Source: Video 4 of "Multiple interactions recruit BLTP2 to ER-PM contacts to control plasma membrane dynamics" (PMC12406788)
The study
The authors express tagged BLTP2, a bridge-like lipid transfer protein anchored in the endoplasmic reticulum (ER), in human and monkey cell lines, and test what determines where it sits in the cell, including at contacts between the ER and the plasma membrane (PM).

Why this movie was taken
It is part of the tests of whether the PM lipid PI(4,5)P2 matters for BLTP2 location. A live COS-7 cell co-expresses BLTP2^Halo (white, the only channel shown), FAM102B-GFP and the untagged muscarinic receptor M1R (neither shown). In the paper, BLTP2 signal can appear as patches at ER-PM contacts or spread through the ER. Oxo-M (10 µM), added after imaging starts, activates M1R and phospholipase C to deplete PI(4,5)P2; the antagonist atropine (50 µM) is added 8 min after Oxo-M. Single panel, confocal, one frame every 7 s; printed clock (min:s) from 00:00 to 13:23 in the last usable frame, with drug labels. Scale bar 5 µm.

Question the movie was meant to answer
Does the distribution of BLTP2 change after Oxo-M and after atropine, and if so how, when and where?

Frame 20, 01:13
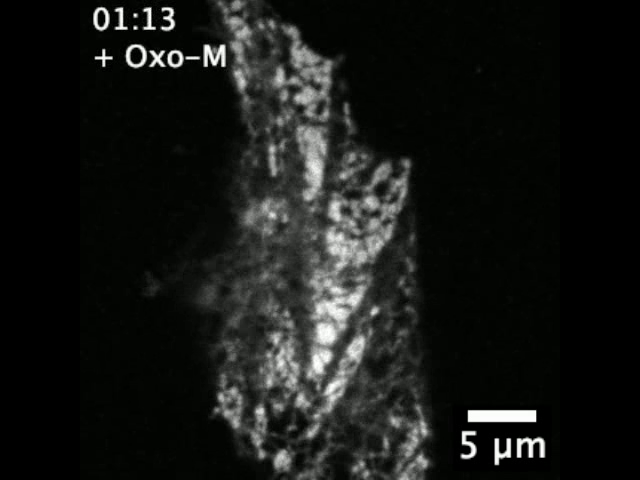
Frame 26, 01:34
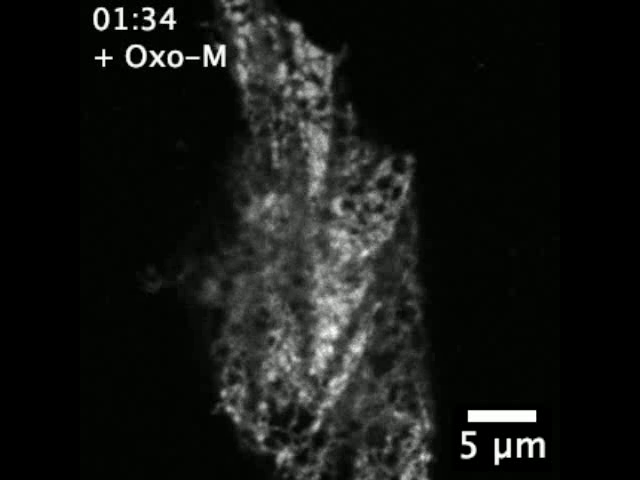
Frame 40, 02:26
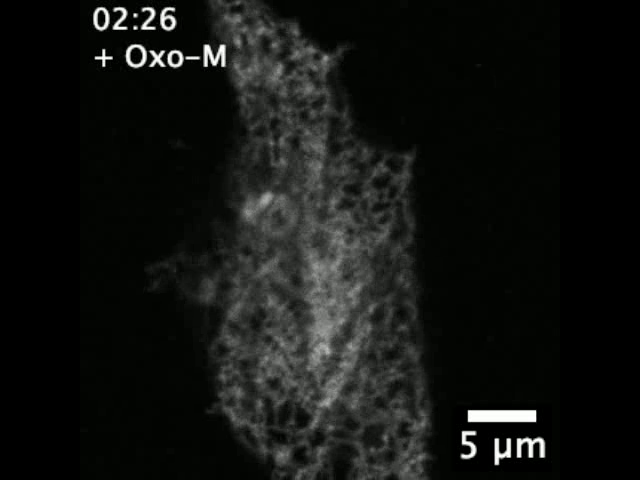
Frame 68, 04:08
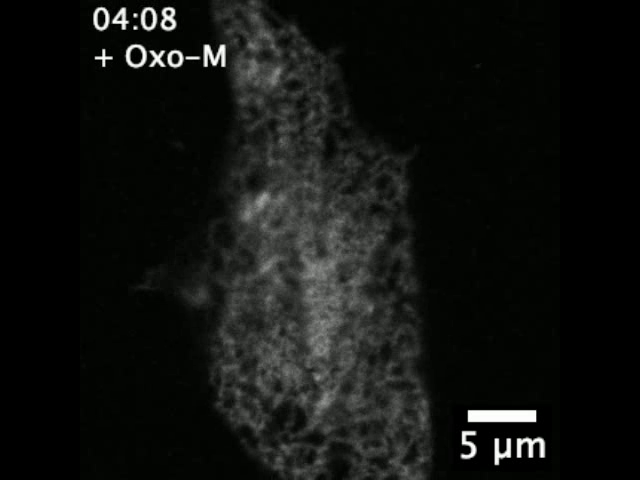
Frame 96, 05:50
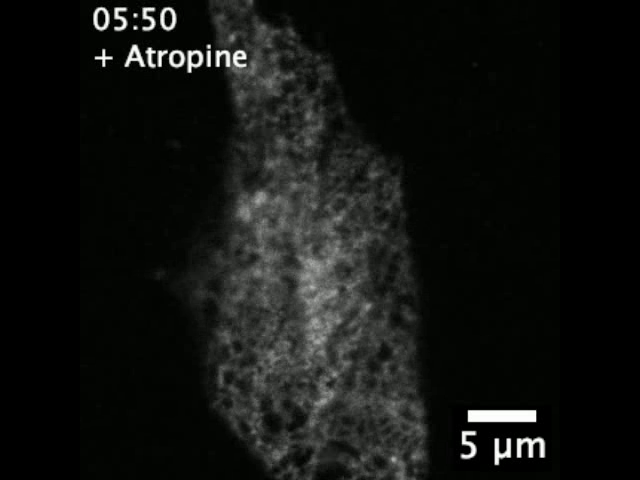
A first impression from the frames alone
Loss and return follow different paths: contacts fade as whole areas but return as discrete beads that grow and fuse. Seen: after the Oxo-M label, patches dim in place with softening edges (01:13-02:18) and do not break into beads first. After the atropine label, BLTP2 returns as separate beads and short rows (07:10-08:23), which thicken and join into plates (08:45-09:44). Inference: if BLTP2 simply tracked PI(4,5)P2 at a fixed ER-PM apposition, recovery should look like the loss reversed. Beads instead suggest nucleation and growth: an attachment must first form locally, and neighbouring tethers then engage. BLTP2 or FAM102B could be part of a cooperative, zipper-like or condensate-like assembly. Alternatively, the ER withdraws slightly during depletion and must touch the PM again point by point. A focus change around the atropine label could make early recovery look grainier, but it would not explain minutes of bead growth and fusion.

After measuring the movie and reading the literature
Contact areas fade broadly but regrow from dots
In one cell, a lipid-transfer protein faded broadly from its contact areas at the cell surface when a signalling lipid was used up, but came back as small bright spots that widened and merged; a second cell did not clearly show the same difference.

BLTP2 sits in the ER and gathers where FAM102B meets PI(4,5)P2 at the plasma membrane. Do these contacts come apart and re-form along the same path? First the limits: the ER, FAM102B and lipid channels needed to find the cause are not shown, and the one sister cell that could repeat the result (Video 3, FAM102A, incomplete loss) is near chance: 7 of 13 tiles by CV, 8 of 13 by bead/gap ratio. The claim rests on one cell.

In that cell, after Oxo-M, broad patches dim in place with a median half-time of 36 s; bright and dim pixels within them fall together. Some thresholded plates do split, from 15 to 24-28 objects. What remains is an ER mesh.

After atropine, half-time is 168 s, and the signal does not rise evenly. Bright sites double from frame 90 to 126 while gaps stay flat; then gaps fill. Of 56 sites at frame 126, 24 share an object with a neighbour; by frame 174, 50 do, and objects fall from 33 to 10. At equal mean brightness and after drift correction, contrast is about 20% higher on return, in 12 of 13 tiles by CV and 10 of 13 by bead/gap ratio. The sign holds across display gammas, and fine contrast outside patches is equal at matched times, which argues against focus. Yet the number of bright spots is the same on both paths and unbiased contrast differs little: the difference is one of contrast and timing.

Video 2, one tubule recovering from PI4P depletion, shows the return half plainly: a dot, lengthening, a second dot, merging. The paper's Fig S2F displays the dot growing, and Fig 3I shows fading on loss, without comment on the path.

The likeliest account is touch-down and spreading of an ER that has opened into a mesh, with slow return giving time for turnover. Weak foreshadowing of sites by the depleted mesh fits. Turnover alone explains much of the lost resemblance to the old pattern, but not the flat gaps. Cooperative zippering or condensation is untested.

The text reports only loss and re-establishment. The nearest paper opened, PMC13523554, already shows induced tethers forming as puncta, which hardly spread. What remains new is modest: natural BLTP2 spots that widen and merge, after broad fading, in one cell.

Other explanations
(1) Speed difference alone: during fast loss the old pattern has little time to change, while slow return lets ordinary turnover write a new one. For: undrugged late turnover is already r 0.72 at 58 s and 0.66 at 88 s, and depleted turnover 0.63 at 58 s, so the low match to the old pattern is no evidence of a special path. Against as a full account: it does not predict gaps staying flat while sites double. About 25%.
(2) PI(4,5)P2 or FAM102B itself returns in spots. For: FAM102 C2 domains need PI(4,5)P2 at the PM (Fig 5A-D). Against: PI(4,5)P2 diffuses freely (PMC9698391, abstract only). Untestable here. About 10%.
(3) Cooperative zipper or condensate. Not excluded, not separable from touch-down here. About 7%.
(4) Focus, drift or display. Drift corrected; sign holds across gammas; non-patch fine contrast equal at matched mean. A blur difference of 2-3 px could remove the CV gap but is not seen outside patches. About 3%.

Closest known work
Nearest opened: PMC13523554. Induced artificial ER-PM tethers turn from reticular ER into discrete puncta within 5 min, described as nucleation-dominated; the puncta then show minimal lateral expansion. Same: return as discrete spots. Left as new: spots of a natural lipid-transfer protein that widen and merge into plates, and a matched-intensity comparison with loss, in one cell.
PMC12406788 (source, opened): reversibility reported; dot growth on one tubule displayed in Fig S2F and Video 2; path difference not described.
PMC5823543 (opened): GRAMD2a leaves and returns with Oxo-M, faster than the PI(4,5)P2 probe on return; no spatial path in passages read.
PMC6408583 (opened): E-Syt1 rearranges ER into ring-shaped contacts; related remodelling only.
PMC8995094 (abstract only): cortical ER lengthens with tethering by EM. PMC11839039 and PMC12270902: abstracts only.

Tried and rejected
Unregistered CV and correlations: inflated by drift, replaced by a check. Autocorrelation length: unusable in depleted frames. More beads per area on return: rejected, counts equal. No fragmentation at all on loss: rejected, 15 to 24-28 objects at fixed threshold. Low match to the old pattern as proof of hysteresis: rejected, turnover explains much of it. Loop in Video 3: bulk measures overlap, 7 and 8 of 13 tiles, most-depleted bin 2.03-2.09 loss against 2.27-2.33 return but depleted and final states 2.17-2.19, so no transient. BLTP2 against lipid: channel not shown.

